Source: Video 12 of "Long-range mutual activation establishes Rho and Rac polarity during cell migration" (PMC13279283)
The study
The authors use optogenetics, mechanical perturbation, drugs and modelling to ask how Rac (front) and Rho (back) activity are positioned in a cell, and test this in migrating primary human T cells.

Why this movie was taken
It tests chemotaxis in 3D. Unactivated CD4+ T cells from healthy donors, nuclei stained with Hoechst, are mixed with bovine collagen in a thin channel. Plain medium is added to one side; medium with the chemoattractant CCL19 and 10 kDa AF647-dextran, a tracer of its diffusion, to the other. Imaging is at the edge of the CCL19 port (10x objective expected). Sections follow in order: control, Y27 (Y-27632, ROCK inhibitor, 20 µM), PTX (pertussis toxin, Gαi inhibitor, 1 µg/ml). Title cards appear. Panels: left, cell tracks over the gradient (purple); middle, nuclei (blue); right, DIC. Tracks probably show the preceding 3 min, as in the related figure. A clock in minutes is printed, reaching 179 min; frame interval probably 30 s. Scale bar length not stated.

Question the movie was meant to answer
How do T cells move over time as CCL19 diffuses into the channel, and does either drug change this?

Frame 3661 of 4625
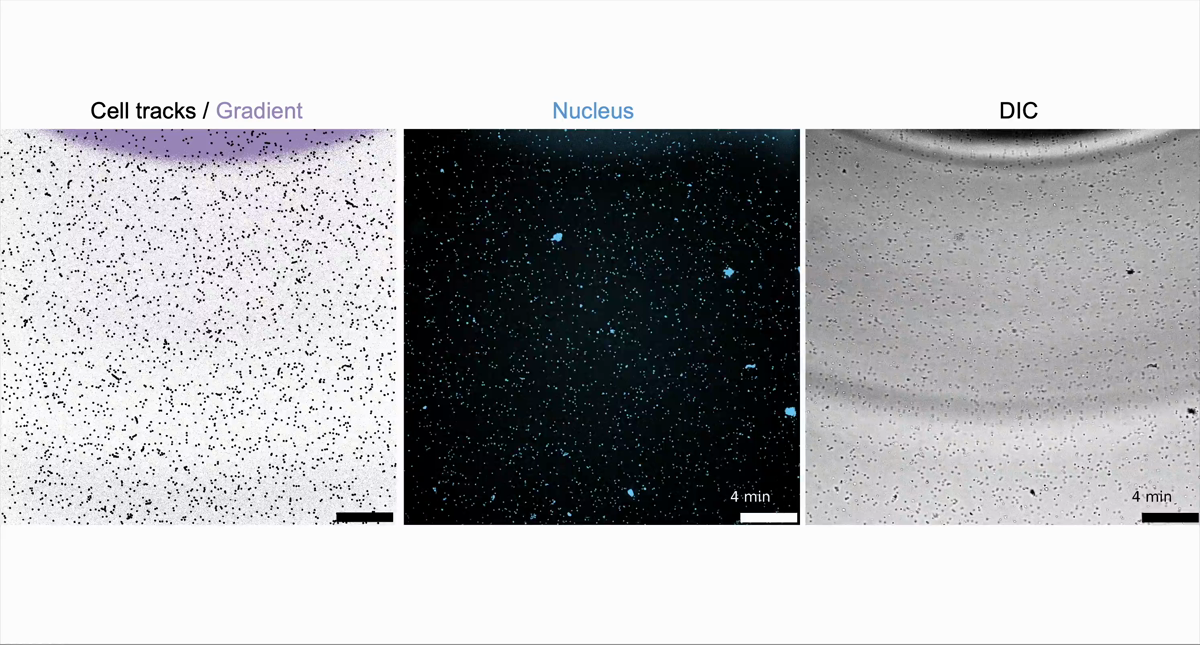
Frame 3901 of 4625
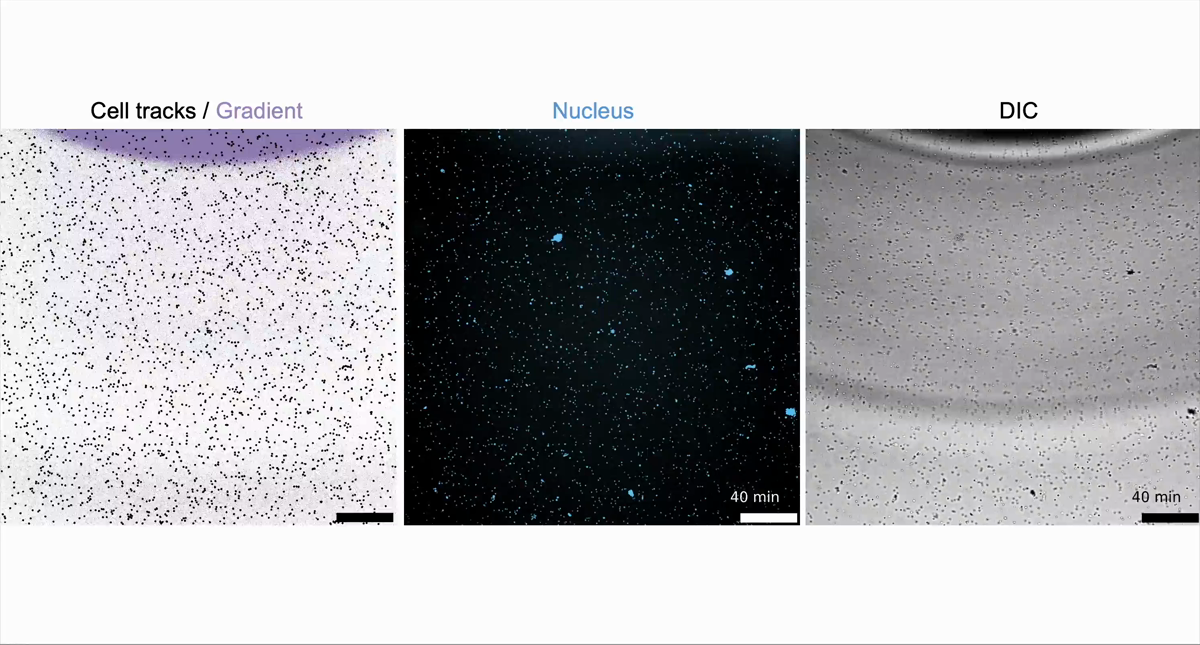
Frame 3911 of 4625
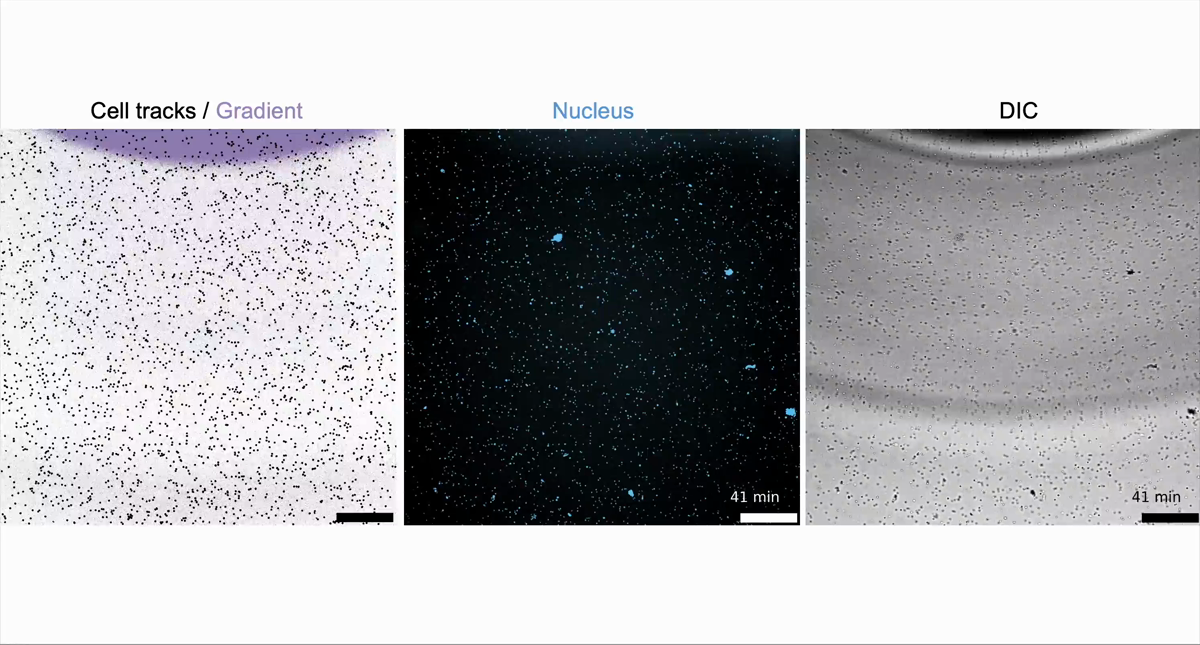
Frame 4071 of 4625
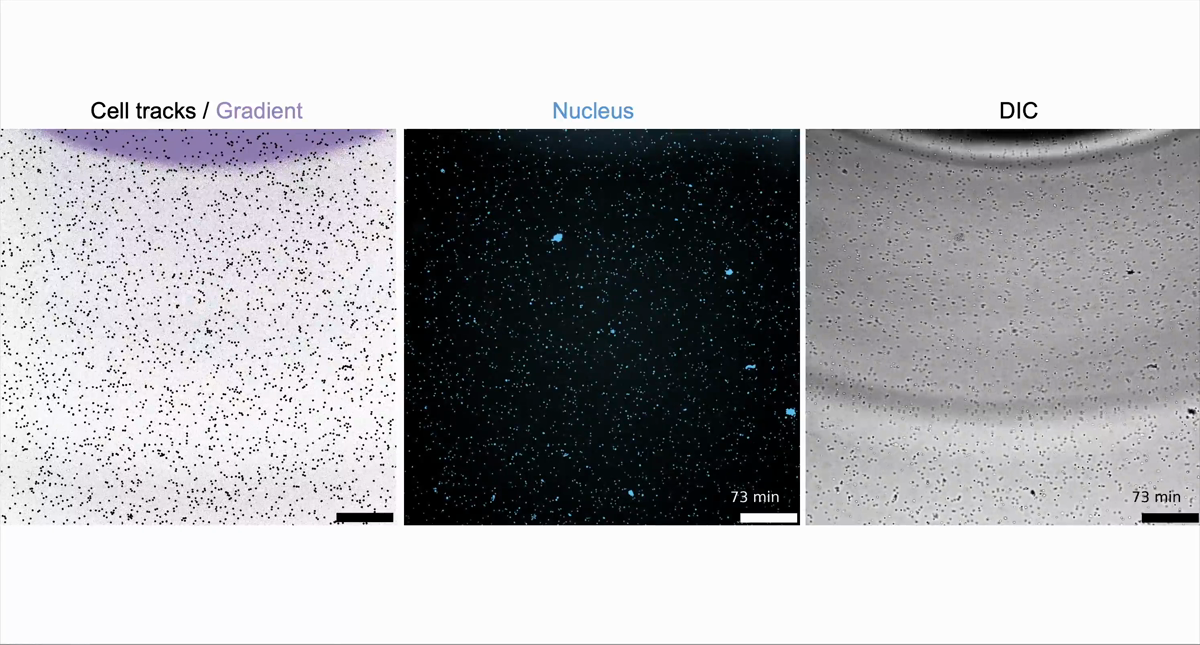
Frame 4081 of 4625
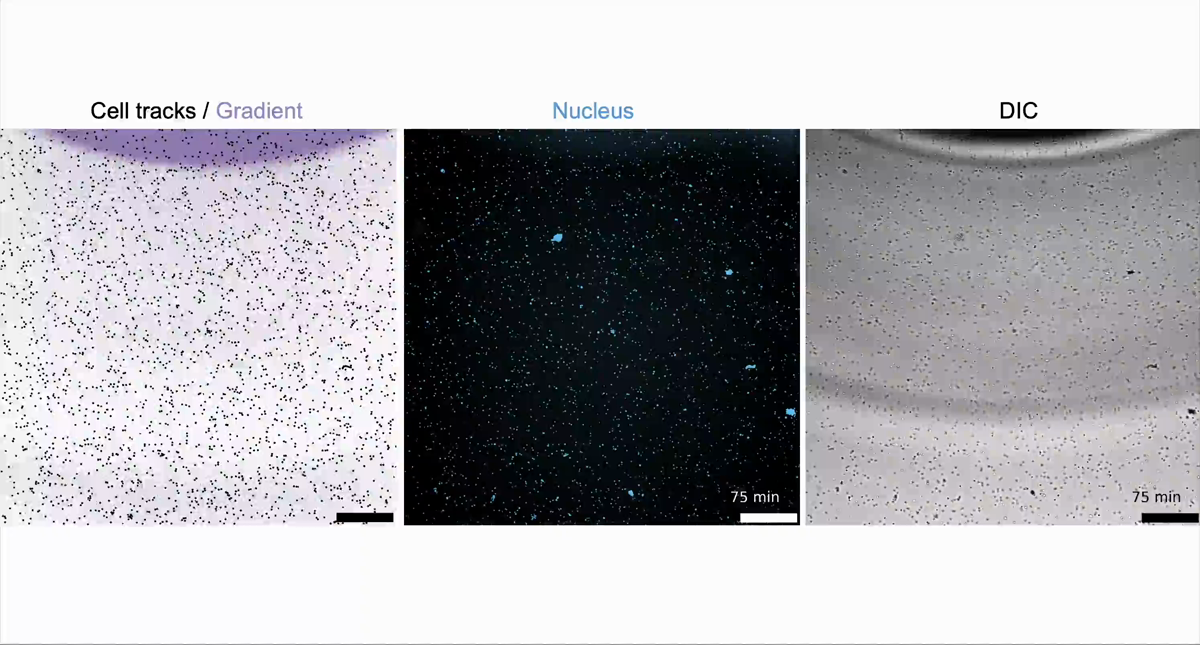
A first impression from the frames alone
MTOR kinase inhibition abolishes both CCL19 recruitment and basal wandering, a deeper arrest than ROCK or Gαi block. Seen: tracks stay dots from 4 to 179 min and groups of cells keep their arrangement, while dextran reaches about mid-field. Control and ROCK-inhibited cells crawled ahead of visible dextran, and pertussis toxin-treated cells kept wandering. The section is missing from the stated section list. Established: KU-0063794 blocks mTORC1 and mTORC2, and in neutrophils mTORC2 is needed for chemotaxis. Inference: because basal movement is lost too, mTOR may be needed to form any stable front and back, not only to read CCL19. Caution: nuclear-panel illumination and the optical fringe at the port differ from the other gels, so this may be another session or donor, and cell health is unknown.

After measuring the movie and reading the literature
MTOR drug brings T cells to a standstill
In one gel of human T cells given an mTOR-blocking drug, the few cells still moving at the start (about 3%) stop within about an hour and none respond as the attractant tracer spreads in; the source paper already plots this.

T cells normally do two things in this gel: a minority wander before any attractant arrives, and many more start crawling as CCL19 spreads. The first reader said that KU-0063794, which blocks mTOR kinase, removes both. In the one KU gel shown this is so, but why is untested: I found no viability test, washout or KU-matched vehicle gel in the movie or the parts of the paper read.

Among the 500 brightest nuclei at each of four starts, movers in the KU gel fall from 63 of 2000 at 10-18 min to 10 by 40-60 min and 1 at 140-165 min. The same test finds 424 rising to 1111 in control and 145 rising to 746 with ROCK inhibitor, and 361 falling to 253 with pertussis toxin. These are repeated observations of the same cells, one gel each. Drawn tracks agree. The clip is not frozen, since tracer spreads about as in control.

Two measurements went against simple wording. KU cells are not fully still at the start, so the arrest deepens over about an hour. Movement after pertussis toxin also fell in the stricter test, so some run-down may come with time in the gel. A looser measure had put KU level with ROCK inhibitor before CCL19; the stricter one does not, and I withdrew that point.

The source paper already contains the result. Extended Data Fig. 10E plots KU speed falling to about zero, below pertussis toxin, from two donors. Fig. 8n shows zero directed velocity, and the reply to reviewers calls the block surprisingly robust. The text groups the three drugs and the video caption omits the section.

The interpretation is partly supported. Loss of movement in the presence of the drug is seen. That mTORC2 is responsible, or that the cells cannot make a front and back, is not. In the paper's own drop assay KU-treated T cells raise Rac and Rho for some minutes after CCL19, which speaks against a total inability. The nearest independent paper found the same drug inhibiting resting T-cell migration to CXCL12, and migration to CCL19 insensitive to rapamycin. Slow loss of health is the main rival. Steady nuclear count and brightness and tolerance of another mTOR inhibitor by quiescent CD4 cells weigh against it without settling it.

Verdict: real, already plotted. What is left is a question: why unstimulated crawling runs down when mTOR kinase is blocked but largely persists when Gαi is blocked.

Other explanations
1. Toxicity, energy loss or off-target effect (~20%). For: run-down to almost no movers; 10 µM in the T-cell assays against 1-5 µM for HL-60 mTOR inhibition in Methods; no stated dose found for the gel. Against: nuclear count steady and median brightness 36 to 33, no sign of condensation, a weak test at this resolution; quiescent human CD4 T cells tolerated Torin-2, a different inhibitor. Not tested for KU.
2. Donor or session difference (~10%). For: different illumination and port fringe; KU starts at 63 per 2000 against 424 in control, and Y27 also starts low (145), so start level varies between gels. Against: N = 2 donors in the pooled curve.
3. CCL19 missing or weak (~3%). Against: tracer spread like control. The tracer is only a proxy, and this would not explain loss of basal movement.
4. Movie or tracking artefact (<2%). Excluded by two nuclear measures, image correlation and the advancing tracer; compression may exaggerate the last zeros.
5. Gel stiffness or compaction (<5%). Only small early drift; mechanics not measured.

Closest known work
PMC13279283 (source, opened): same experiment and same result, plotted. It is the nearest known; nothing in the observation is new beyond per-nucleus counts.
PMC3171460 (opened): nearest independent paper. Same inhibitor, human resting T cells; KU inhibited CXCL12 transwell migration more than rapamycin, while migration to MIP-3β (CCL19) was insensitive to rapamycin. Differs: end-point transwell, no basal tracking, KU with CCL19 not reported.
PMC4900667 (opened): Rictor knockdown in HL-60 gives severe chemotaxis defects and larger leading edges; other cell, genetic loss.
PMC8033042 (opening passages only): human T cells in a CCL19 gradient respond mainly by increased, weakly biased exploratory movement; no mTOR.
PMC5342446 (opened): quiescent human CD4 T cells tolerate Torin-2; no migration.

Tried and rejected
My first draft said KU and Y27 gels were alike before CCL19 (12% each). The stricter test on bright nuclei went against this: 63 against 145 per 2000 at 10-18 min and 24 against 145 at 22-34 min; I withdraw it, noting the paper's pooled speeds do start close together.
My first draft called PTX wandering steady; a check shows a fall from 361 to 253 per 2000.
Isolated KU rises at 75 and 120 min (10-11%) did not recur in the windows 80-100 and 115-130 min (2 and 4 per 2000), so they are treated as detection dropout.
Rejected: frozen frames; whole-gel drift as cause of early KU tracks; a late CCL19 response spreading from the port (none in KU quarters, present in control and Y27); nuclear loss. Cell shape in DIC: too few pixels. KU track-mark count 546 to 320 is not cell loss, as nuclear count is steady. Y27 nuclear counts at 4-10 min were unstable. One script gave no output.

